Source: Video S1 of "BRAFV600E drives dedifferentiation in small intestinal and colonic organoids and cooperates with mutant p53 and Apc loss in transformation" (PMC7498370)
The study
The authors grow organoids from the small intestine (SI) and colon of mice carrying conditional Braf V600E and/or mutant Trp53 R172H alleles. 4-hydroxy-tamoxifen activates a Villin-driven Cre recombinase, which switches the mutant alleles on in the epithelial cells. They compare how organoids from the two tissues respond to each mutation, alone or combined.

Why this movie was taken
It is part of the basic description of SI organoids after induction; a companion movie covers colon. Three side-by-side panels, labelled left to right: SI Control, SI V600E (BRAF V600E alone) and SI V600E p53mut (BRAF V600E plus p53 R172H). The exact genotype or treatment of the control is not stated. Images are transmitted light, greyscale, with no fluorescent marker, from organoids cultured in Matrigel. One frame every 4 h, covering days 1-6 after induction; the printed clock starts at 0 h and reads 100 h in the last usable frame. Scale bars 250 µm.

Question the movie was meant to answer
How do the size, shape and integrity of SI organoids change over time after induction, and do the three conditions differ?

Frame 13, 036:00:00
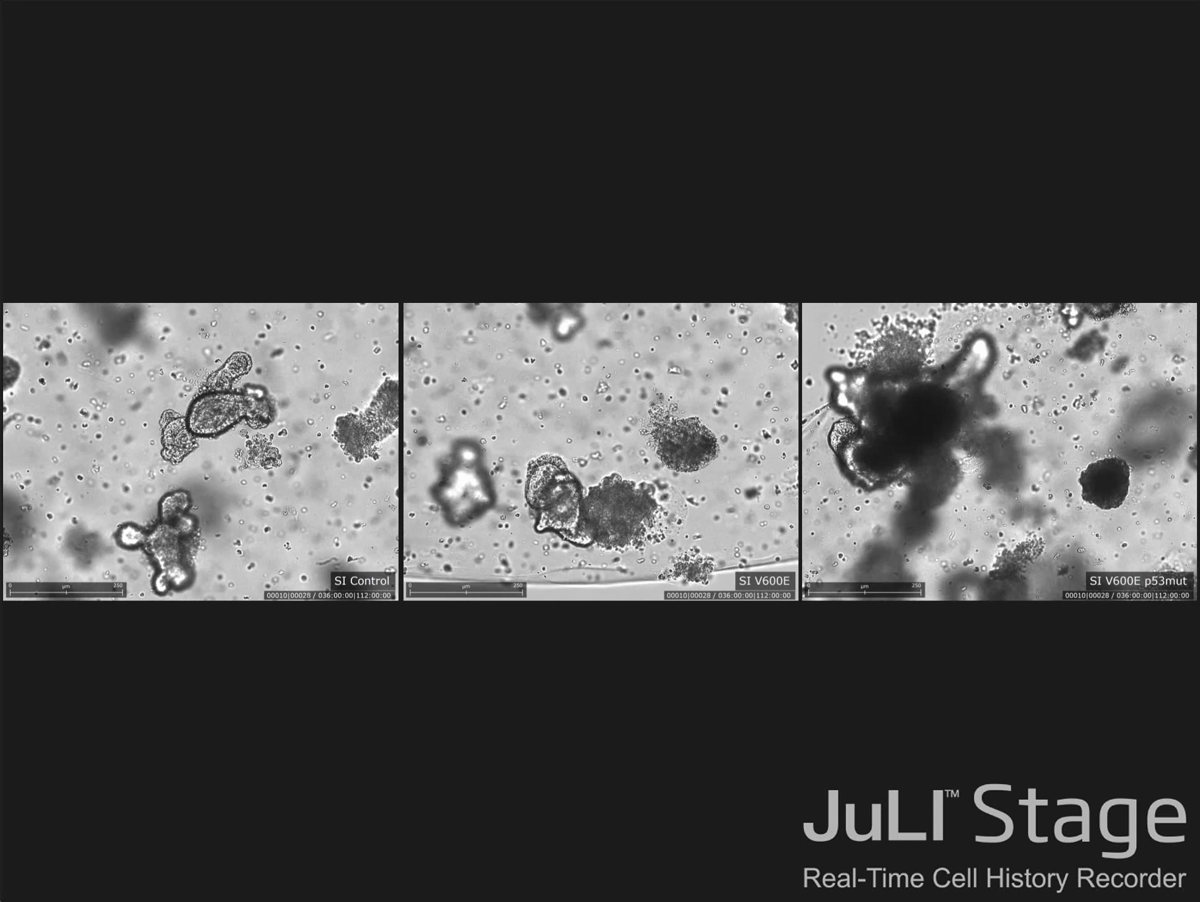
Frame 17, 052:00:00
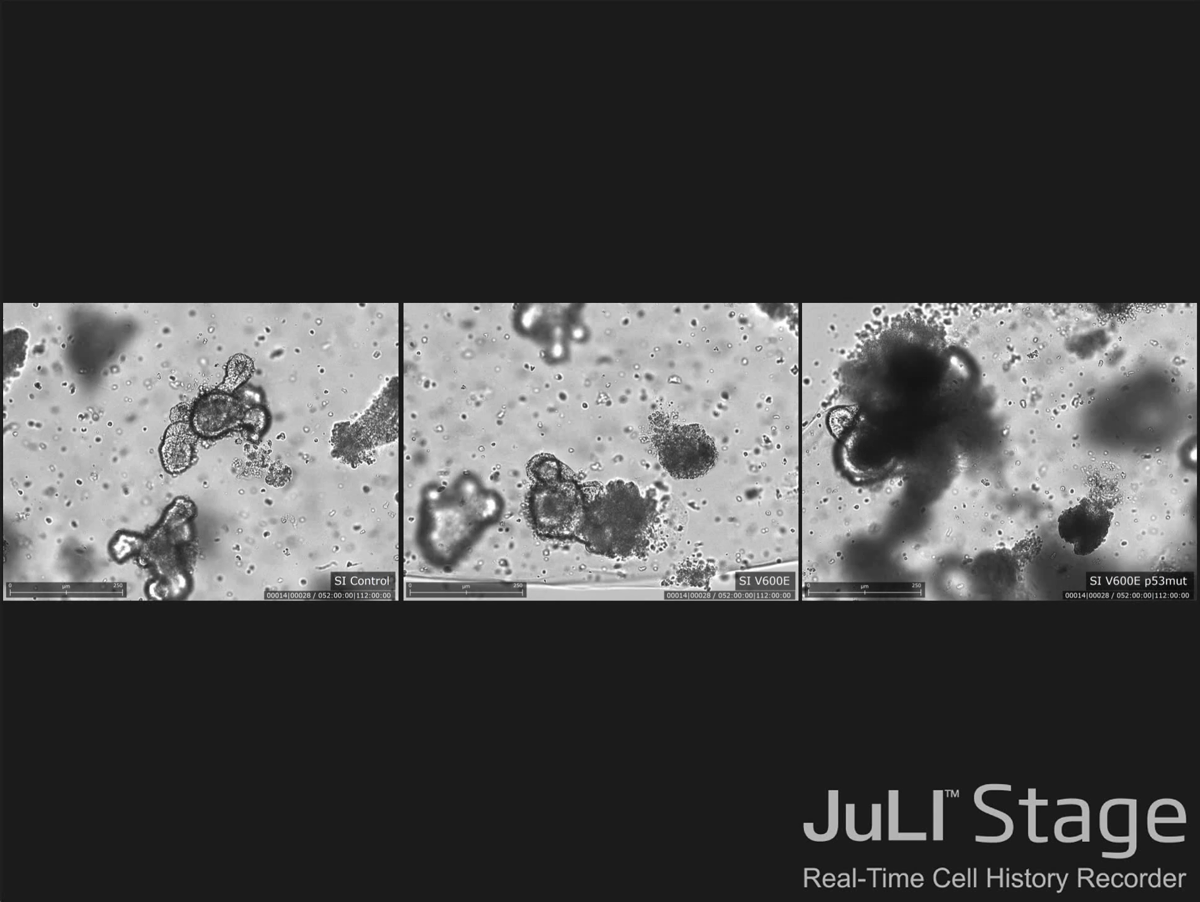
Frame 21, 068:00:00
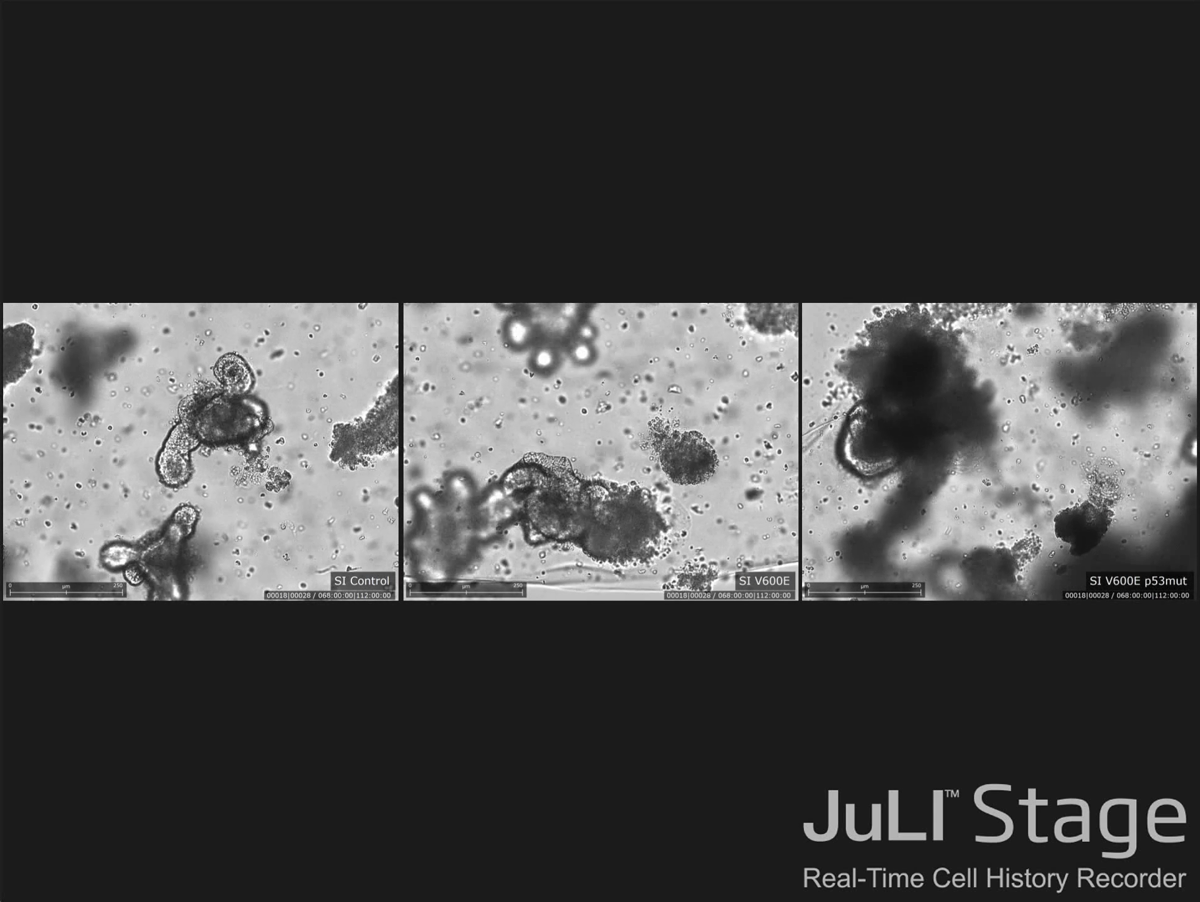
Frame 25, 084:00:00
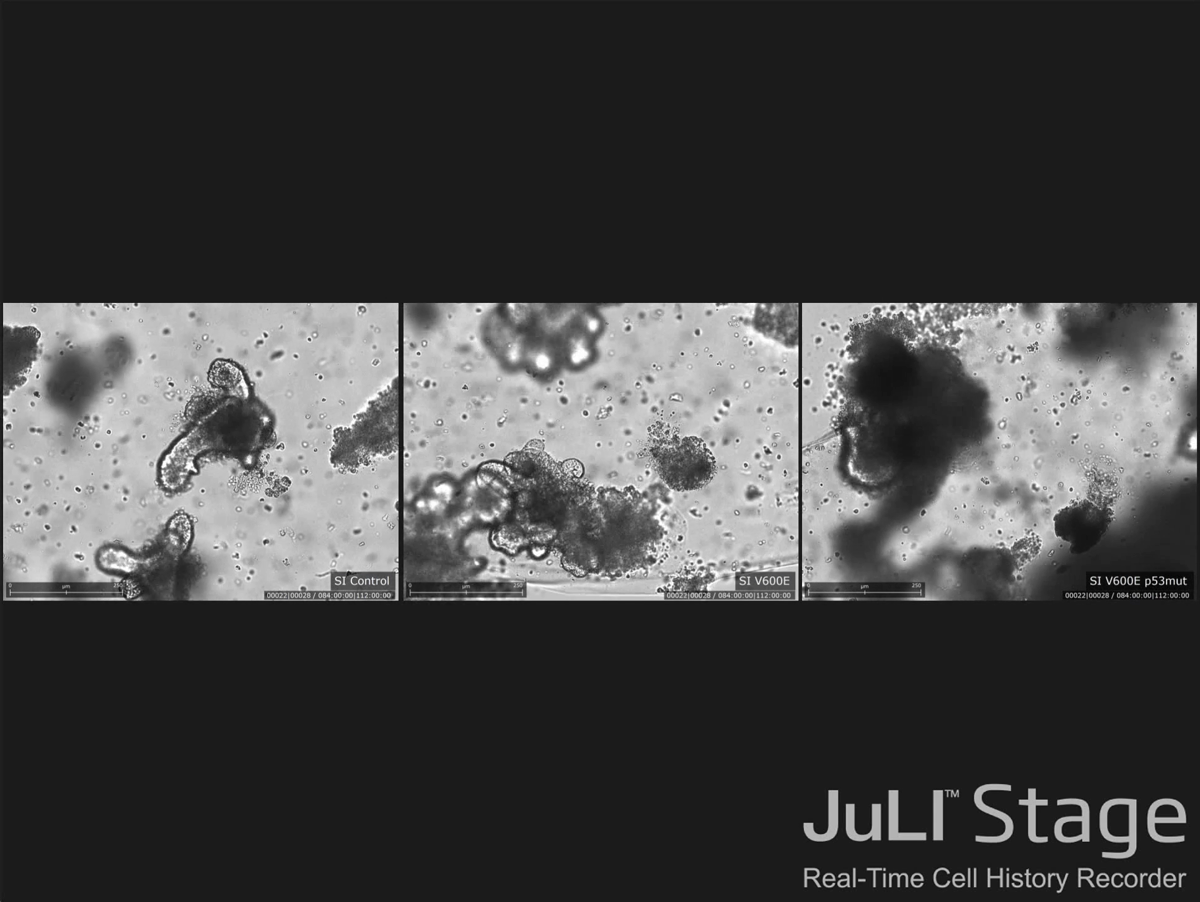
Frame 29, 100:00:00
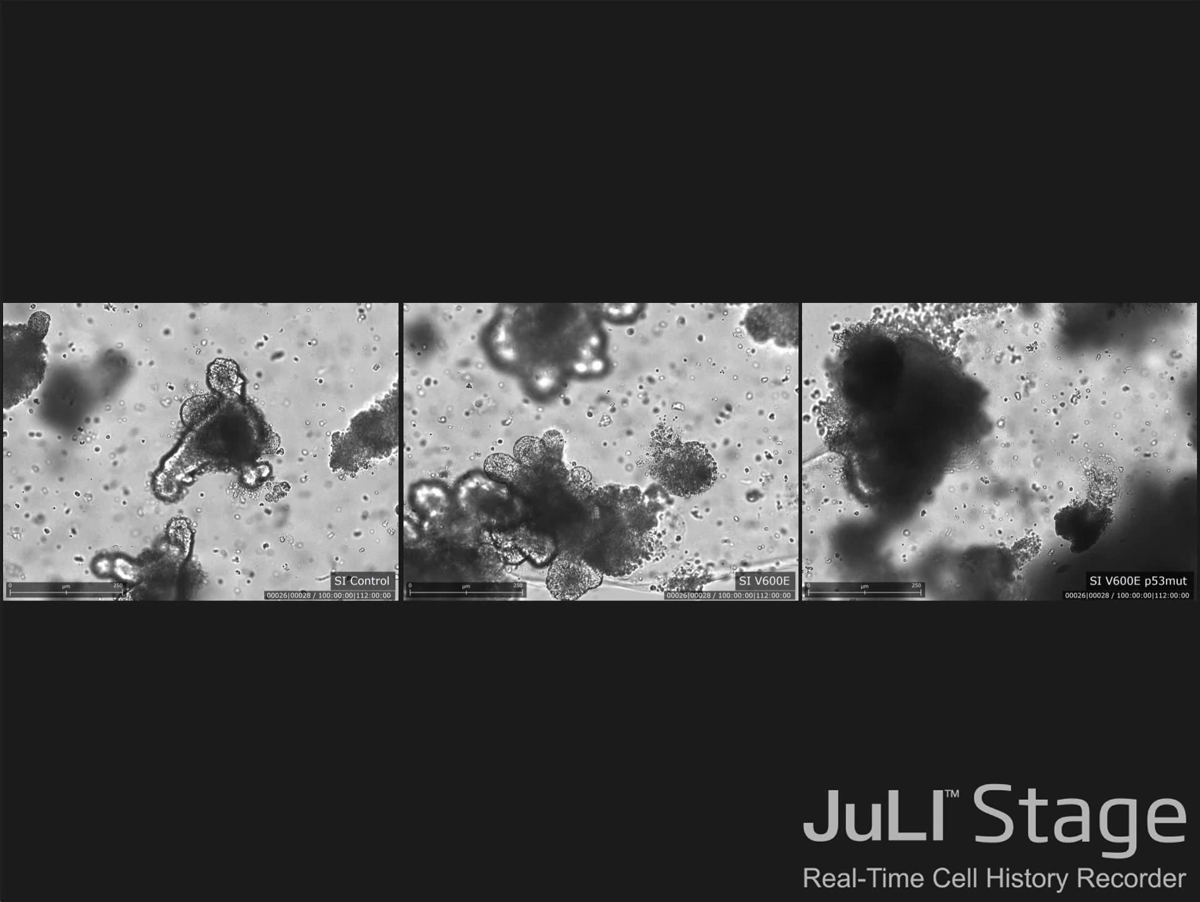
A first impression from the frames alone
A clump that looked dead gains rounded lobes after an epithelial organoid contacts it. Seen: the clump is ragged and granular from 0 h and barely changes at first. The oval organoid reaches it by about 20-24 h and spreads a foot along or beneath it. By 84-100 h the clump looks cobbled and a near-spherical lobe stands at their border. Inference: living epithelium may spread over or into the clump and use it as a scaffold, or hidden survivors in the clump may regrow, perhaps aided by signals from the neighbour. Projection overlap is a serious alternative.

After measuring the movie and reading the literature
Lobe beside dead clump likely neighbour's bud
In the one event seen, the round lobe that seems to sprout from a dead-looking clump is most likely the bud of the living organoid next to it, although an automatic tracking check could not confirm the last steps, and nothing shows that contact revived the clump.

One event, one pair of bodies, one movie: in the small-intestinal BRAF V600E panel a granular clump is touched by a living organoid and later has a round lobe at its border. No test that would settle ownership of the lobe (lineage label, depth, viability, matched clumps without a neighbour) can be run on this movie.

The sequence itself is real. The organoid buds at 12-16 h, the bud meets the clump at about 20-24 h and spreads along its lower edge, and a lobe stands there at 84-100 h. Duplicate opening frames and slow drift do not explain it.

Followed by hand with drift removed, the bud tip becomes a dome within the clump's outline by 40 h, enlarges from about 40 to 68 um by 76 h, then emerges below and reaches about 98 um. I then checked this automatically, and the result was mixed. Tracker and hand agree within 5 px in 8 of 12 steps, but differ by 10-20 px in 3, two of them the emergence at 80-88 h. The tracker also misses the lobe at 84-88 h, where it is plain by eye, so it fails as a test there. Texture separates the bud from the clump in 7 of 7 frames at 32-56 h, but not reliably at 60-80 h. The early part is therefore solid and the late part rests on judgement. I lowered my confidence that the lobe is the organoid's bud from 85% to about 75%.

Other evidence favours ordinary budding. The same organoid makes round lobes on its far side, and 2 of 2 out-of-focus organoids bud without touching the clump. The clump's free right edge does not advance. Against this, its lower edge does move outward after 76 h, which could be tissue beneath or growth of the clump. The lone granular body grows no lobe, but it is one imperfect control.

Hidden survivors are the main rival. In Video S3, a granular colon clump with Apc loss and visible epithelium regrows lobes, as Fig. 5A shows for that genotype. In Video S2 living lobes sit beside granular material. Neither shows a role for contact: 0 of 2 movies.

The paper describes expansion and then disintegration. Supplementary Fig. S1F shows unstained lobes beside red-stained debris, in Control as well as V600E, and the methods mention clearing dead debris. The nearest outside paper opened describes colliding chicken organoids that fuse.

Seen: a living bud meets a granular clump, and a lobe later stands at their border. Untested: that the clump is dead, that it guided the bud, that contact revived anything. The revival claim is not supported.

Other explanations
1. Hidden survivors in the clump regrow, with or without contact: about 17%. For: the trace is weak at 60-88 h, so a second source at the border is not excluded; in S3 a granular clump containing epithelium regrows lobes (1 of 1 such clump followed; colon, Apc loss), and Fig. 5A shows recombined (green) lobed growth by day 6 in that genotype. Against: the free edge does not advance; the 32-36 h bump does not enlarge.
2. Contact or neighbour signals revive the clump (first reader's idea, a subset needing cause): about 3%. For: order of events only. Against: n=1, no matched control.
3. Focus change alone: about 5%. Against: the lobe extends beyond the earlier clump outline.
Separate question, compatible with the best explanation: did the clump guide the bud (scaffold or invasion)? About 8%. The bud turns sideways at 16-40 h, but gel drift, organoid expansion and sliding past in depth are not excluded.

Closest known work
Nearest opened: PMC7498370 (source, opened in part): same cultures, living lobes beside stained debris in Fig. S1F. Left as new: only this single time-lapse of one bud passing one clump, with no mechanism.
PMC6514079 (opened, keyword passages): chicken intestinal organoids move, collide and fuse in Matrigel; Y-27632 prevented fusion. Same: contact during growth. Differs: living partners, species. The source medium contains 10 uM Y-27632, which argues, weakly, against fusion here.
PMC6400930 (abstract only): apoptotic bodies stimulate neighbouring stem cells; only bears on a dead-to-living signal, not tested here.
PMC7903752 (abstract only): live imaging of pancreas and cholangiocarcinoma organoids; context.

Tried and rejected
A check segmentation failed and was discarded; the repeat outlines the clump and lone body but has an imposed left edge, so clump area is not used as growth. Template matching and the texture test were added to check the hand trace: partly supportive, inconclusive at 60-88 h. The lone upper-right body was rejected as a proper control because it changes state during the movie. S3 was rejected as a test of contact (different tissue and genotype, epithelium present at start). Literature searches (titles and abstracts only) found no report of a dead organoid clump revived by contact, which is weak evidence of absence.

